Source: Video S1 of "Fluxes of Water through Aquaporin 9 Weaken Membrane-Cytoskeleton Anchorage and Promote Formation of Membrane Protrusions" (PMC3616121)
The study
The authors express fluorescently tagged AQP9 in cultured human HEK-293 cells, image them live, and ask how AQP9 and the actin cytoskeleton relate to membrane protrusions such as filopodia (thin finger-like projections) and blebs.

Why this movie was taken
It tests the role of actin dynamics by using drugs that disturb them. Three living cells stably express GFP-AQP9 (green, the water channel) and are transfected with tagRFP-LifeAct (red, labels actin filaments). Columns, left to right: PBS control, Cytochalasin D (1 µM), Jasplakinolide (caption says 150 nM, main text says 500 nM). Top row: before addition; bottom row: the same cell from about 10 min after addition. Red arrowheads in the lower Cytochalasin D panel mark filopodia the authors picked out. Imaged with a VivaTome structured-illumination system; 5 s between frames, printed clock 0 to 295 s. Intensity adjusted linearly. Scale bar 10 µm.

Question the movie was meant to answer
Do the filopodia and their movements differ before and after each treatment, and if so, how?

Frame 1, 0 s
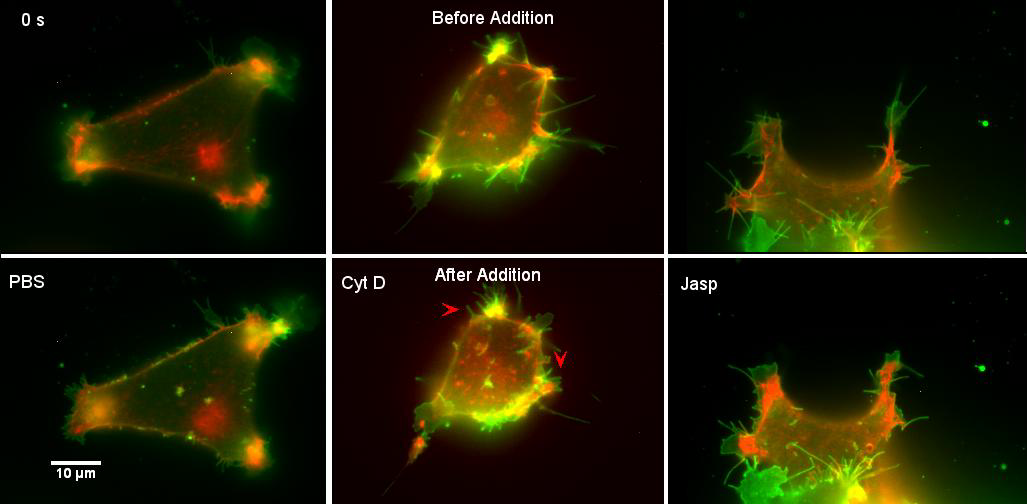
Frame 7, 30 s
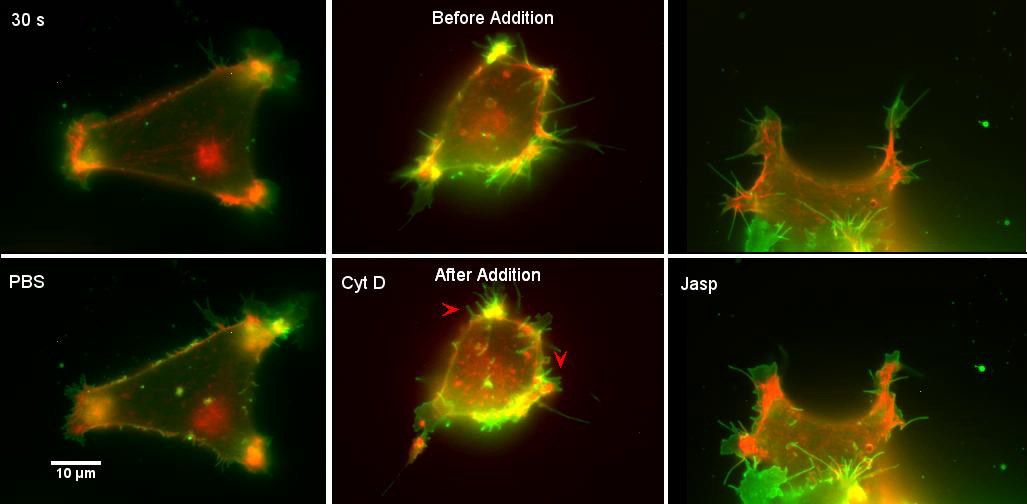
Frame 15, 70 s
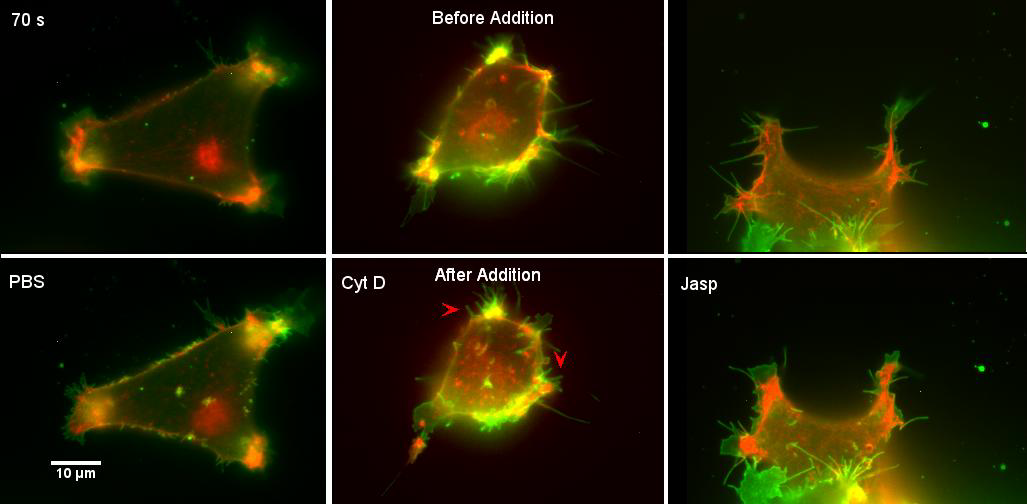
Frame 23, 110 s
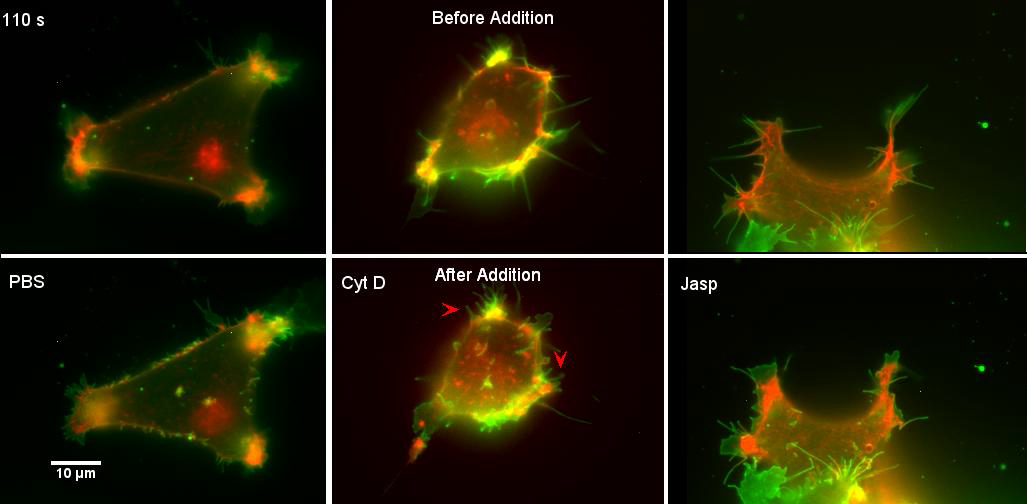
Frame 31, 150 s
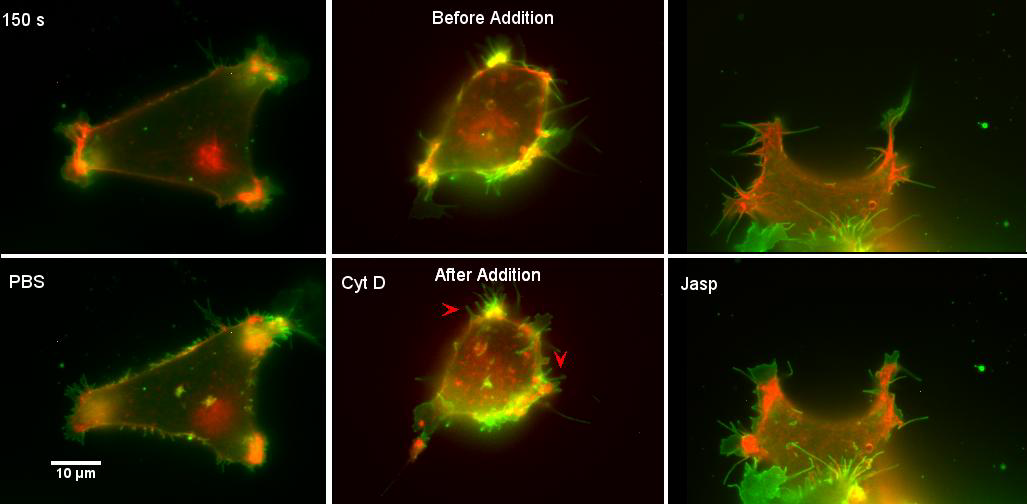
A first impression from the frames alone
After jasplakinolide, filopodia stand as AQP9-marked membrane with little visible LifeAct in the shafts, and LifeAct collects behind them. Before drug, the lower-left foot sends out spikes that carry LifeAct along their length. After drug, the fringe of the same foot and arms is marked almost only by AQP9, with LifeAct ending sharply in dense masses behind it. The projections nevertheless keep their length and place. Filament stabilisation alone would be expected to keep LifeAct in the shafts. Possibly core bundles were drawn back or never replenished while adhesion holds the membrane tubes out, or LifeAct binding or its free pool changed. A brighter AQP9 display or sequestration of LifeAct by the dense masses could also hide weak shaft signal.

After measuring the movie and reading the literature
Actin draws back inside one drug-treated cell foot
In one cell filmed after jasplakinolide, the labelled actin in one foot drew back about 1.8 µm in five minutes while the membrane edge stayed put, but the thin filopodia showed no clear loss of actin label and smaller retreats also occurred without the drug.

What cannot be settled comes first. There is one jasplakinolide cell, no second movie of the drug, and no myosin, adhesion or AQP9-free test. A perimeter-wide comparison I could run did not show that actin retreat is specific to the drug.

The first reader claimed that filopodia lose LifeAct after jasplakinolide. This is not confirmed. Distal shafts are LifeAct-poor before drug as well as after (pooled ratio 0.23 and 0.21, left side; outer halves 0.19 and 0.20). Basal halves may fall (0.43 to 0.28, p=0.09). Left-side reach is shorter after drug, so lengths are not shown to be kept. The paper itself shows LifeAct stopping short of the tip in untreated filopodia.

The second part, LifeAct gathered behind an AQP9-marked fringe, holds on one side of the cell. In the left foot and arm the outer micrometre falls from a ratio of 1.05 to 0.33, near a neighbour without LifeAct. During the after recording the foot's LifeAct front retreats about 1.8 µm behind a fixed AQP9 edge, in 12 of 12 rows. A swept band loses 84% of its red against about 30% in the body, so bleaching and display do not explain it.

Several measurements narrow the meaning. The right side of the same cell loses little or no LifeAct (0.86 to 0.76, and 1.19 to 1.31). The same foot's front retreats 0.94 µm before drug, about half the later value. PBS cells have LifeAct-poor fans, and the PBS left foot gap grows from 2.2 to 3.0 µm. Around the perimeter, retreat of at least 1 µm at a fixed edge occurs at 21 of 81 PBS-after sites and 1 of 87 jasplakinolide-after sites; this test largely missed the visible foot, so it is weak as a negative but rules out calling retreat unique to the drug.

The likeliest cause for the foot is that edge assembly fails while contraction continues, so the network leaves an adhering membrane. Growth cones in 500 nM jasplakinolide do this, and retraction there requires myosin II. In this movie cause and mechanism are untested, and I give it about even odds, with ordinary drug-independent retraction the main rival.

Figures 1, 4, 5, 7 and 8 and the passages read do not report it; Fig. 5 shows the jasplakinolide cell in AQP9 only. What is new is small: one HEK-293 foot with AQP9 marking the edge.

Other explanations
1. Ordinary, drug-independent actin retraction or a LifeAct-poor fan in this foot. For: same foot retreats 0.94 µm before drug; PBS left foot gap grows 0.8 µm; PBS fans are 47-93 µm². Against: the left-side poor area is 0-4 µm² before and 27-42 after, and the after-drug front is sharp and dense. Probability 0.3.
2. LifeAct displaced by the drug or sequestered in the masses. Could lower the initial sheet signal; does not by itself explain a moving front; not excluded. Probability 0.12 as main cause.
3. Display scaling or bleaching. Body red falls about 30%, the swept band about 84%; neighbour green brightens 1.2-1.35x. Too small for the foot; may matter in weak shafts. Probability 0.05.
4. Bundles drawn out of filopodia (first reader). Distal R/G unchanged; basal p=0.09 unresolved. Probability 0.1, as an addition to any of the above.

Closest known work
PMC3281045 (opened) is the nearest. Same: 500 nM jasplakinolide depletes peripheral actin from an adherent membrane edge, with central build-up; it shows a myosin II requirement. Different: Aplysia neuron growth cones on poly-lysine, with electron microscopy. Left as new here: only a single HEK-293 foot with AQP9 marking the membrane, drug-specificity unproven.
PMC2682576 (opened by passages): a minority of I-BAR filopodia lack distal actin; latrunculin, not jasplakinolide.
PMC3616121 (source, opened): LifeAct lags the AQP9 tip in growing filopodia and blebs, no drug.
PMC5299216 (abstract excerpt only): jasplakinolide slows beads on fibroblast lamellipodia; no actin-membrane gap in the excerpt.

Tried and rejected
Shaft loss: tested by hand traces and ridge segmentation; no distal loss, basal loss unresolved. Hand traces near the cell gave some negative or extreme ratios, and chroma compression limits thin lines. Pooled right-arm 'before' ratio rejected because the mask caught the arm. Drug-wide retreat around the perimeter: tested in six panels, not supported; the test undercounts the visible foot (1 of 87 sites at >=1 µm), so it is a poor negative. First frames have lower background. Drift, repeats and gain checked.

